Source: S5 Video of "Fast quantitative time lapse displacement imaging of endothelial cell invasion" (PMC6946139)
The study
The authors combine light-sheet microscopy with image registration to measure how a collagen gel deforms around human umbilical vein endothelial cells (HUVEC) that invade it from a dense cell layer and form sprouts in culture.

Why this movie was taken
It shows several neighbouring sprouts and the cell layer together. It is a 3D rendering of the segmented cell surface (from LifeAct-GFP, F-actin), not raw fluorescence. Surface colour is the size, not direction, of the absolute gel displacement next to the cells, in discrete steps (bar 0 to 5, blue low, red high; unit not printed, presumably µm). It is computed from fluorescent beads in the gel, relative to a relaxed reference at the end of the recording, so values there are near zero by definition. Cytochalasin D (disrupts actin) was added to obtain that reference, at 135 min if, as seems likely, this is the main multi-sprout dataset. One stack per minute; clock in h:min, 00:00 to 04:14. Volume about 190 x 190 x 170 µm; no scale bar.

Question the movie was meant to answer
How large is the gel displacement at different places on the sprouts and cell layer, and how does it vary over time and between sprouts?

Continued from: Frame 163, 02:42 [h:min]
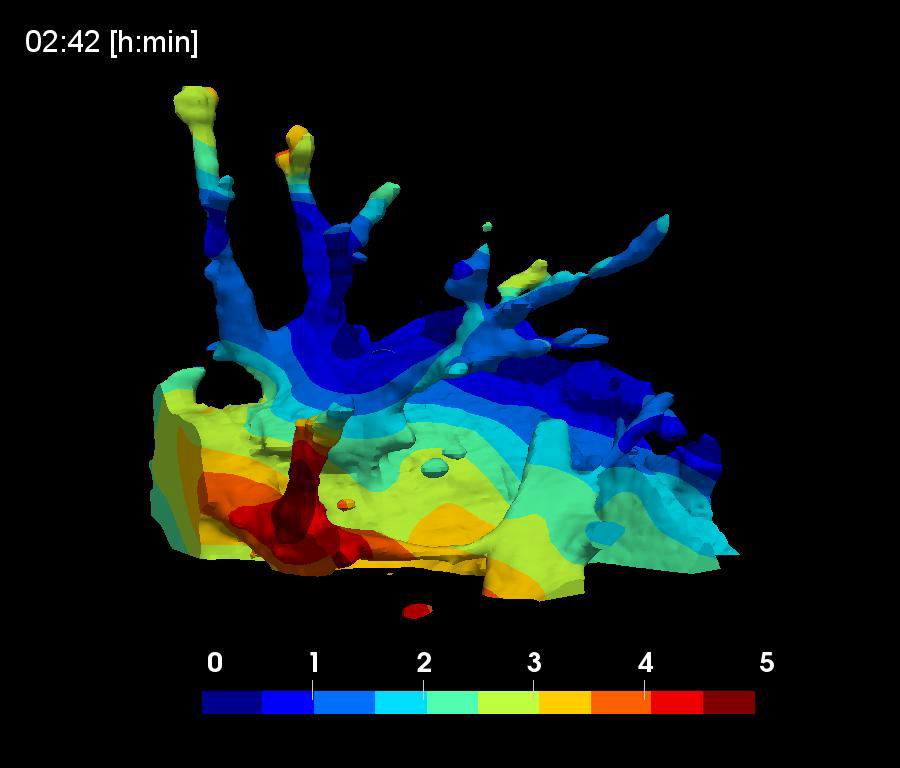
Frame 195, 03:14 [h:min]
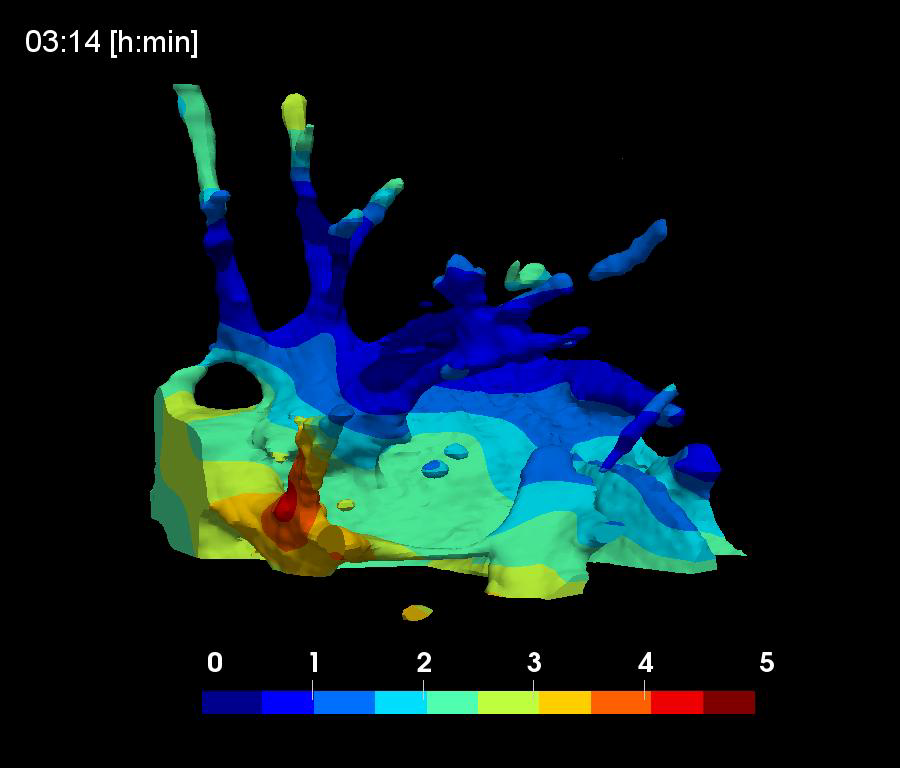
The cells are now losing tension across much of the culture, the broadest relaxation so far, although their protrusions persist. The middle of the layer falls from 2.5–3 to mostly 2–2.5, and the lower front lobe also drops. The near sprout holds above 4.5 until about 02:53, then unloads to about 3–4 by 03:14, along with its base. The tallest sprout slims, and the gel beside the part still in view eases to 2–2.5.

Such shared decline fits fading actomyosin contraction, perhaps a slow cytochalasin effect, but natural relaxation is also possible. It is not uniform: the upper right layer rises slightly to 1–1.5, and the bent sprout extends while its tip keeps 2.5–3. That extension could be actin-driven, but a drug-treated companion sprout also lengthened for about an hour, so it does not show that actin still polymerises normally.

The central sprout loses the strand joining it to the middle layer between 02:53 and 02:58, as displacement there falls below 1. The cell may have released an adhesion and withdrawn it, or the strand became too thin to segment. The right-hand long sprout's isolated end more likely reflects a thin link, since it separates and rejoins.

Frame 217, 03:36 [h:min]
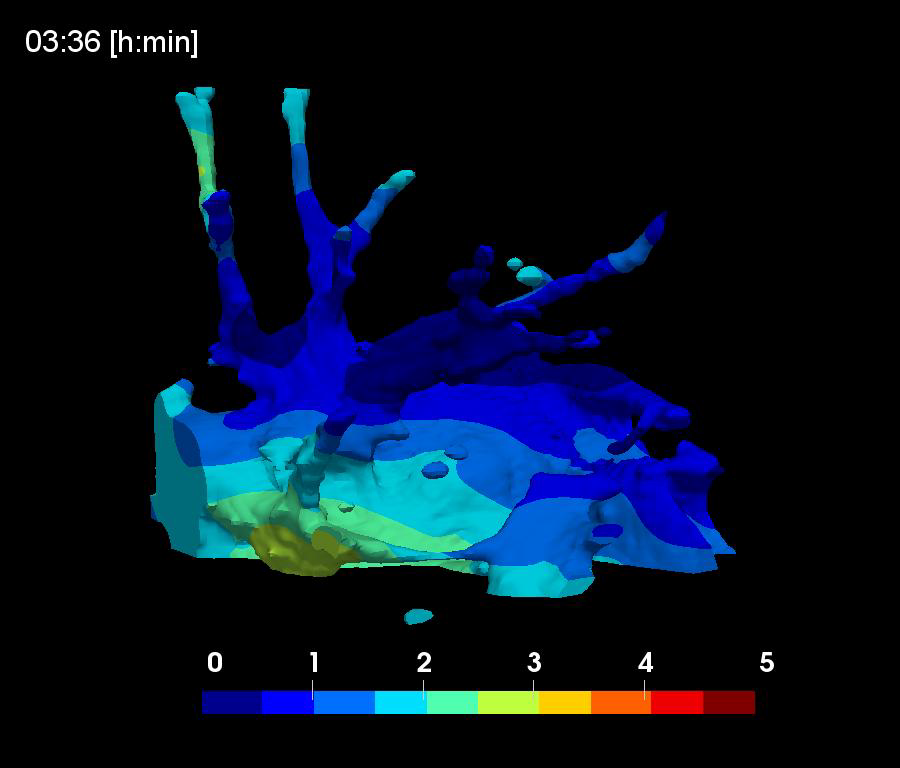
The cells are releasing their hold on the gel almost everywhere, and the release speeds up at the end: the layer's mean displacement falls about twice as fast after 03:25 as around 03:10. The near sprout's lower shaft falls from about 3.5–4.5 to 2.5–3.5 by 03:25, and its base briefly recovers from 2.5–3 to 3–3.5 at 03:29. By 03:36 the base reads 2.5–3, and the shaft has become a short, thin remnant at 1.5–2, so the sprout has probably retracted or thinned below segmentation. The middle of the layer drops from 2–2.5 to mostly 1.5–2, while its upper part falls mostly below 1.

Such shared unloading fits fading actomyosin tension, perhaps from a slow or late drug effect. Part of it is built in, however, because displacement must approach zero at the end-of-recording reference.

Protrusions persist: the tallest sprout forks just below the top of the imaged volume while its upper shaft keeps 2–2.5, and the bent sprout rises until it too meets that limit around 03:28, as gel beside its end eases to 1.5–2. Meanwhile the gap's upper rim breaks open, and the right-hand lower sprout's arm largely disappears after 03:32, consistent with weakening cell contacts and retraction.

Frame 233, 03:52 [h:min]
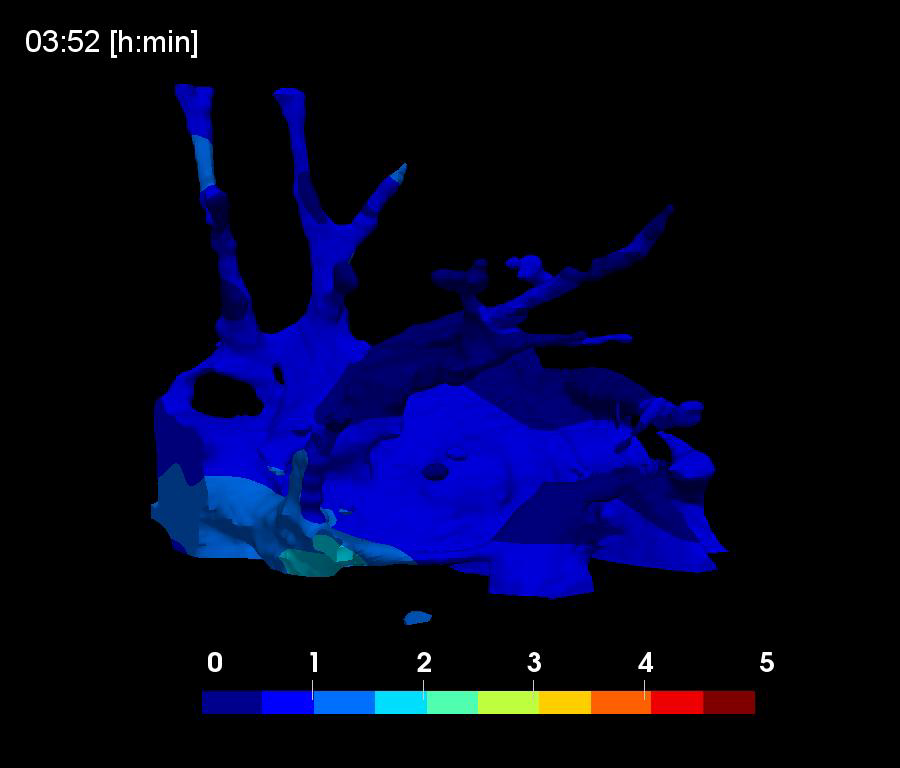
The gel is recoiling almost everywhere as the cells stop holding it, yet most sprouts keep their form. The middle of the layer falls steadily from 1.5–2 to 1–1.5 by 03:44 and 0.5–1 by 03:52. The tallest sprout's shaft drops from 2–2.5 to 1–1.5, and gel beside the bent sprout's visible end from 1.5–2 to below 1. The near sprout's base, the last strong load, eases from about 3 to 1.5–2.5. One place briefly goes the other way: beside the bent sprout's base displacement rises from below 1 to 1–1.5 around 03:42, then falls again by 03:49. A small late pull could do this, as could a shift in the segmented surface.

Losing load without broad collapse fits fading actomyosin tension while cell bodies remain in their gel channels, perhaps from slow drug action. The approaching zero reference also forces this decline, so its size alone cannot prove drug action.

The cells still change shape: the right-hand long sprout's tip tapers and a nearby arm lengthens slightly, so some remodelling may continue. The gap's rim rejoins by 03:47, so its earlier opening was reversible or a thin edge missed by segmentation, and is poor evidence of failing contacts.

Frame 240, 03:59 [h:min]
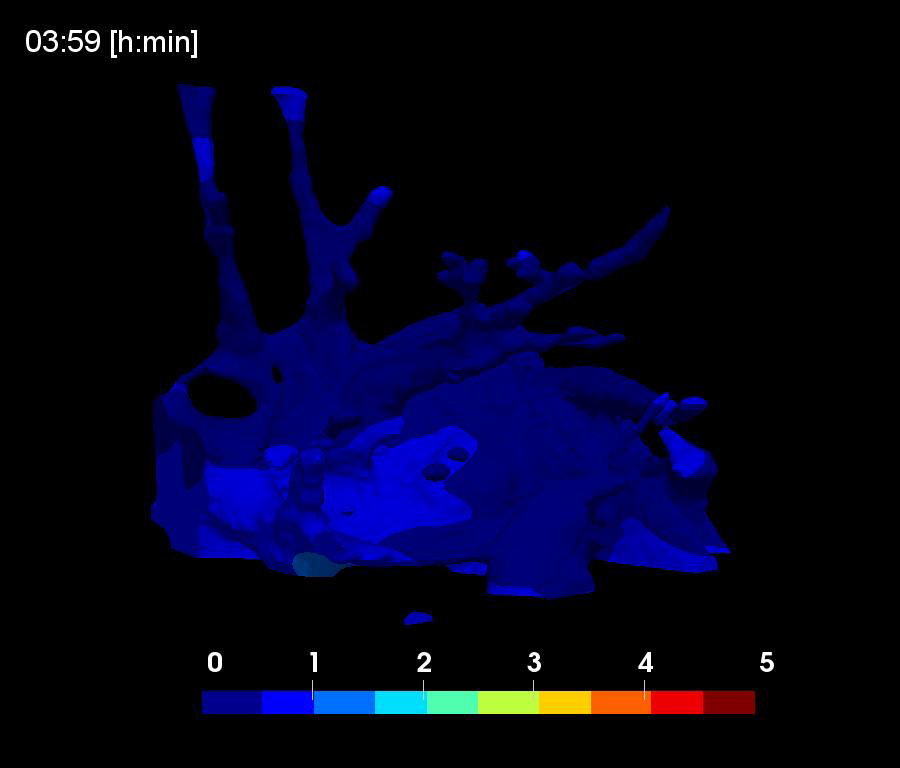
The cells now hold the gel only weakly, and its remaining strain has shrunk to a few patches. The layer below the two tall sprouts falls from 0.5–1 to below 0.5 by 03:58. The middle of the layer lags, with its 0.5–1 region shrinking inward from 03:57. Gel at the near sprout's base, the longest-lasting load, drops from 1.5–2.5 to a small patch near 1–1.5.

The fastest step comes between 03:54 and 03:56, when the layer beside that base falls from 1–1.5 to 0.5–1 and the near sprout's last thin shaft disappears. The pointed side arm of the neighbouring tall sprout also becomes shorter and blunt. Probably these processes lost actin support or adhesion and withdrew, as late cytochalasin action would predict, though thinning below segmentation could explain the lost shaft.

The right-hand long sprout keeps its length, and the two tallest still reach the top of the imaged volume, so losing traction has not caused a large collapse; small changes at their hidden tips would be missed. Near-zero displacement is still partly imposed by the approaching reference.

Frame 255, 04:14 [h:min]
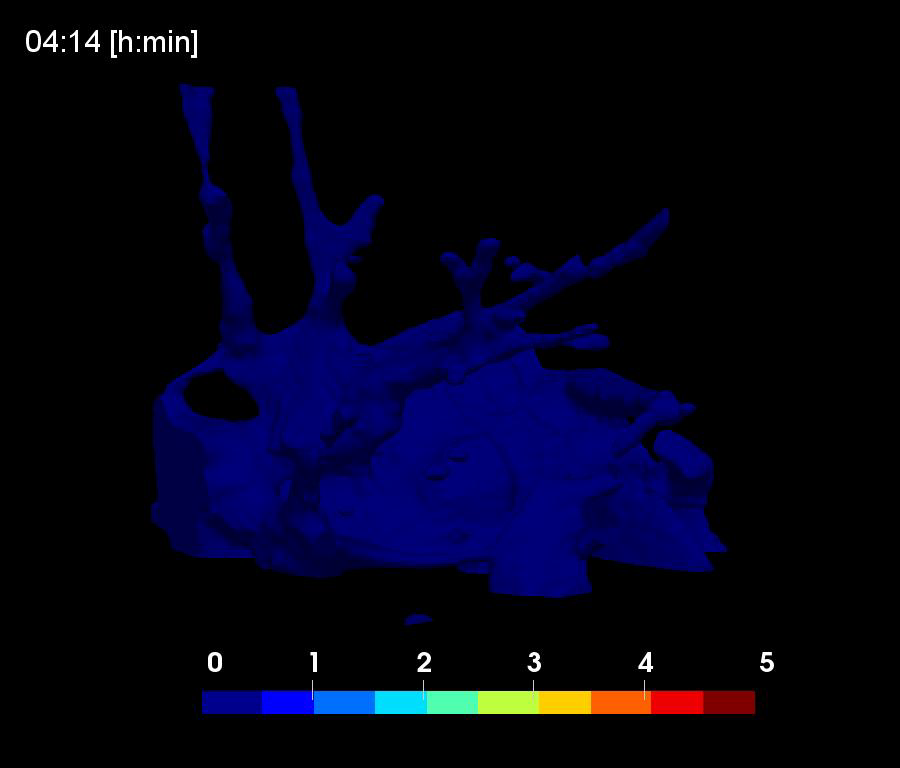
The gel has reached the state used as its relaxed reference, so the uniform reading below 0.5 at 04:14 is partly definitional. Any tension the cells still hold would be invisible here, and would make the earlier displacements inaccurate. Most remaining load goes quickly: by 04:02 gel at the near sprout's base is below 1 and the middle of the layer almost entirely below 0.5. A patch of the layer under the gap lingers at 0.5–1, vanishes at 04:08, reappears at 04:09 and is gone by 04:11; such flickering is more likely measurement noise near the bin edge than cells pulling.

The cells unload without a visible collapse. The tall sprout above the gap still reaches the top of the imaged volume but narrows to a thin neck by 04:14 above a lumpy shaft. In a companion sprout given the relaxing agent, F-actin gathered into clumps along a shaft that kept its form, so late drug action is plausible here too, although this rendering cannot show the actin itself. Yet the central forked sprout lengthens one arm, so shape change, or shifting F-actin segmentation, has not stopped.

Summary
Endothelial cells in the layer and its sprouts pull on collagen, probably through actomyosin and integrin adhesions, while actin-driven tips explore. The gel was already loaded at 00:00 and loaded further by 00:14. Two widespread steps, at 00:15 and 02:15, moved even distant gel and are best read as recording breaks, so they cannot be timed as contractions. Between them load changed largely sprout by sprout. The near sprout went through pull-and-release: above 4.5 from about 00:36, down to 1.5–2 on its shaft by 01:27, and above 4.5 again by 01:52. The bent sprout stayed above 4.5 past 01:03. The right-hand lower sprout loaded, unloaded and then collapsed by 01:15; a new arm later grew beside its stub. Tips kept extending and retracting, often beside little-displaced gel.

The second break coincided with the presumed cytochalasin addition. Load did not drop at once, but faded broadly by 03:14 and faster by 03:36, reaching the near-zero reference by 04:14. Most sprouts kept their visible form, though the two tallest left the top of the imaged volume. Slow drug action fits: a drug-treated companion sprout kept changing shape for well over an hour. Drift or natural relaxation could contribute, and the reference forces the endpoint.

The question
The movie answers partly. Displacement ranged from below 0.5 to above 4.5, the top of the scale; a companion rendering scaled to 6 shows that peaks are clipped here. It was often largest at the near sprout's base and adjoining lower layer, and along the bent and tallest sprouts' upper shafts (01:03, 02:14). The upper layer and central sprouts were mostly low. Neighbours differed several-fold and changed at different times; the near sprout's two loading jumps came about 70 minutes apart. The late decline was shared (03:36, 04:14). Direction and force are not shown, the printed scale lacks a unit, and late values depend on the reference, so displacement cannot rank the sprouts by strength.

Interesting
1. A low-displacement zone separates strongly displaced sprout shafts from the lower layer (01:03, 02:14). Bead vectors from the same recording point toward this zone from both sides, down the sprouts and up from the lower layer, so it is probably where opposing pulls meet rather than where cells are idle. Moderate to high confidence. Inward bead movement is also reported around other endothelial sprouts [PMC4763258]. Distant gel is displaced too, so some residual shift remains possible; strain maps, which ignore uniform shifts, would separate these.

2. The near sprout loads and unloads repeatedly. Bead vectors converge on it around 00:36 and diverge from 00:47, so the first cycle is a real local pull and release. This could be cycling between RhoA-driven contraction and adhesion slip. High confidence in that first event, low in a regular rhythm, since there are about two cycles and one recording break. Imaging myosin and paxillin with the beads, with and without a ROCK inhibitor, would test it.

3. A gap opens in the layer beside the tallest sprout at about 00:44, enlarges by 02:14, and remains at 04:14 after unloading. Cells may have parted, or begun forming a lumen-like opening. Low confidence, since thin edges can escape segmentation and its outer rim opens and closes. VE-cadherin and membrane labels would show whether junctions opened.

